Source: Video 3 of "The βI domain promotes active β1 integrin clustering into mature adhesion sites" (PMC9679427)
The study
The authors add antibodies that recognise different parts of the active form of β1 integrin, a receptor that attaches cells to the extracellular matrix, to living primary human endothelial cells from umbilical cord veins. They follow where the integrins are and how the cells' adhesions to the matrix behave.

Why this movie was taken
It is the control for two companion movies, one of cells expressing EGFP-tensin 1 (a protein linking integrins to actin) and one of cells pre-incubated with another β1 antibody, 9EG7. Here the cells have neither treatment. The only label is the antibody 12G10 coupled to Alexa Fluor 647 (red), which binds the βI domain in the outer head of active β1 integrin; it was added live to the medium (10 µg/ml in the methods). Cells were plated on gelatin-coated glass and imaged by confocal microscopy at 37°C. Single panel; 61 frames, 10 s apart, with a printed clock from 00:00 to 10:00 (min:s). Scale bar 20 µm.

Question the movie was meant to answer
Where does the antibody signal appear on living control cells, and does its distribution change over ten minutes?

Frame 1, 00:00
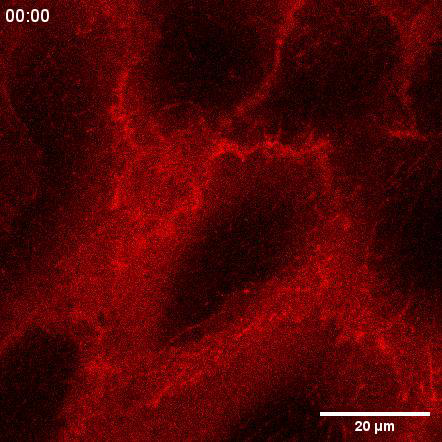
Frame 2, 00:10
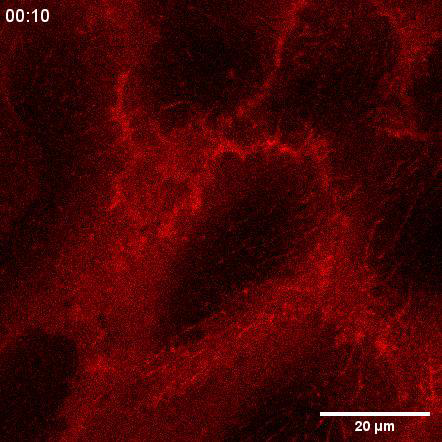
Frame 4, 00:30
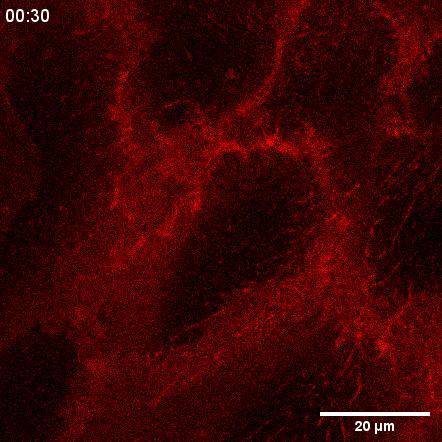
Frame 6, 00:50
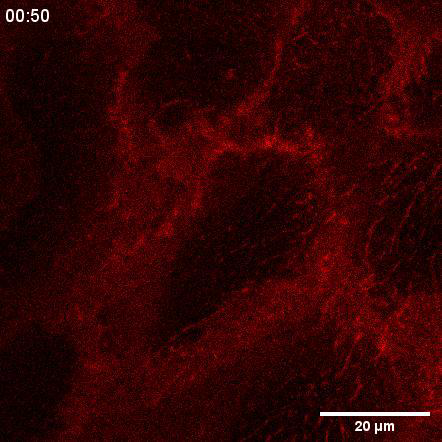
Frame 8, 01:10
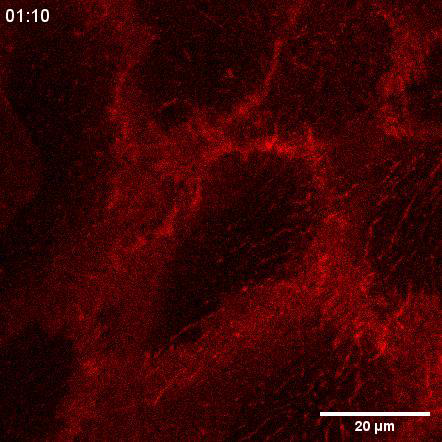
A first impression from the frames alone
Broad overlap-like borders sharpen into narrow contact lines across the sheet. Seen: at 00:00 wide hazy territories separate small dark ovals. By 04:50-05:50 the upper-left and upper-right contacts are thin lines and the lower band is narrowing; by 08:00 the broad haze left of the central cell has been replaced by dark area ending at a thin S-shaped contact. The central cell's dark area therefore grows several-fold, mostly toward the left. Inference: overlapping lamellae may withdraw into edge-to-edge contacts, perhaps as a reaction to antibody that stabilises active β1 integrin. The other reading is that free antibody clears from narrow clefts and exposes lines that were always there. The lower band narrows through focus jumps, which favours some real remodelling at least there. If real, the untreated control is not a neutral baseline.

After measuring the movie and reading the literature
Some cell borders narrow, one by moving
After a β1-integrin antibody is added, four of six measured borders between blood-vessel cells become narrower and two do not; in one of the four the edge visibly moves about four micrometres, while beside another the change is mainly antibody haze fading in place.

The test that matters most cannot be run: no movie shows these cells without antibody, and no membrane is labelled. Whether 12G10 causes any narrowing, and whether a wide band is truly overlap, stays open.

What is seen is mixed. At matched upper focus, four of six borders narrow between frames 14 and 49: the lower band from 9.5 to 3.5 µm, C 8.2 to 2.2, E 5.1 to 1.6, F 4.2 to 2.2. Two, A and D, keep their width. So this is not sheet-wide sharpening.

Part of it is fading. Left of the central cell the haze loses over half its contrast by frame 11 (121 to 46), and a fixed edge explains 98.5% of the variance, though the edge creeps about 2 µm. Haze decay also accompanies 12G10 in Videos 2, 4 and 5. At upper focus the central dark area roughly doubles; it does not grow several-fold.

Part is movement, shown at one border. Averaged along the lower band, the edge stays near 24 µm for five minutes, then shifts about 3.6 µm in 90 s as contrast rises. All seven segments over 22 µm narrow. Five of seven favour a moving edge beyond the gain that the same model gets before the sweep; two do not, and several late fits hit their bounds. Locally the story is less clean: two segments moved before frame 29, two first bulged outward, and the upper edge also came in. Stage drift of 3.3 µm explains most of the raw leftward shift. After correction A and D move 2-3 µm, E about 1.4; F and C stay within tracking spread. E and F narrow, but fading and movement were not separated there.

Video 2 repeats the narrowing at one of two contacts, 9.6 to 2 µm. New 9EG7 first marks thin lines there, then broadens to 5-8 µm, which warns that label width is not overlap width.

I infer that one overlapping margin retracted beneath clearing haze (0.75). Ordinary junction motility is the likelier cause: HUVEC lamellipodia overlap and retract over 1-5 µm in about five minutes without antibody (PMC7815704).

The paper shows the change without discussing it: Fig 3A, with thin 12G10 borders in fixed cells of Figs 2A, S2 and S3. Fig S1 shows both thin and broad ones. Intact 9EG7 first gives broad zones in S3, a lead, not a test. The deciding experiment is a membrane or VE-cadherin marker before and after 12G10, isotype antibody or medium.

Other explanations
Antibody clearing alone. For: global mean falls 78 to 46 in 60 s; C fits a fixed edge at R2 0.985. Against: B's edge moves with rising contrast. 0.15 for B, 0.75 for the haze beside C.
Focus change. For: refocusing at frames 12, 14, 30, 49 and 60; B's main sweep follows the frame-30 jump. Against: B 24.2 to 23.9 µm across that jump; sweep occurs without a large jump; position kept at 49 and 60. 0.1-0.15 for B.
Stage drift. Real (3.3 µm), explains most of the raw leftward shift; cannot change width. 0.03.
Ordinary junction motility. For: published lamellipodia of 1-5 µm and about 5 min; contacts act asynchronously; segments +20 and +40 bulge outward before retracting. Against: B is longer (22 µm) and wider than described there. 0.55 as cause of the real movement; antibody 0.25; medium addition, light or other 0.2.
Label loss by endocytosis. For: puncta appear; paper shows more internalisation with 12G10 (Fig 4A,B, S4). Against: would fade a band, not brighten its shrinking remnant. 0.2 as contributor to B; likely contributor to haze loss.

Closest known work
PMC7815704 (passages opened), nearest: junction-associated intermittent lamellipodia, 1-5 µm over about 5 min, overlap neighbours in HUVEC sheets and retract, and VE-cadherin plaques cluster. Same: size, time, overlap then retraction. Different: VE-cadherin/actin markers, no integrin antibody. Left as new: only that such a change is seen in a movie used as the 12G10 control, over about 22 µm of one border.
PMC9679427 (source, opened): same movie; thin borders visible in its figures, not measured.
PMC4316742 (passages opened): Ang2 activates β1 integrin, with endothelial retraction and central active-β1 adhesions. Same: active β1 and retraction. Different: Tie2 silencing, long times, adhesions elongate rather than fragment.
PMC6119192 and PMC11187247: listings only, not opened. PMC3734079: tried, not available.

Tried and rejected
Whole-image registration (20 px, dominated by moving lines) replaced by fixed patches. Raw kymographs overstated translation. Logistic fit at C is pinned at its bound from about frame 23 and was dropped after that. Several B segment fits end at the window bounds late, so half-height widths carry the segment count. Dark area leaks at lower focus. Map correlation of red haze with later 9EG7 in Video 2 (0.48-0.63) was too ambiguous to show whether overlaps persist. Video 2 positions not drift-corrected; widths only. The earlier claim that four other lines move was narrowed: A and D clearly, E modestly, F and C within tracking spread.

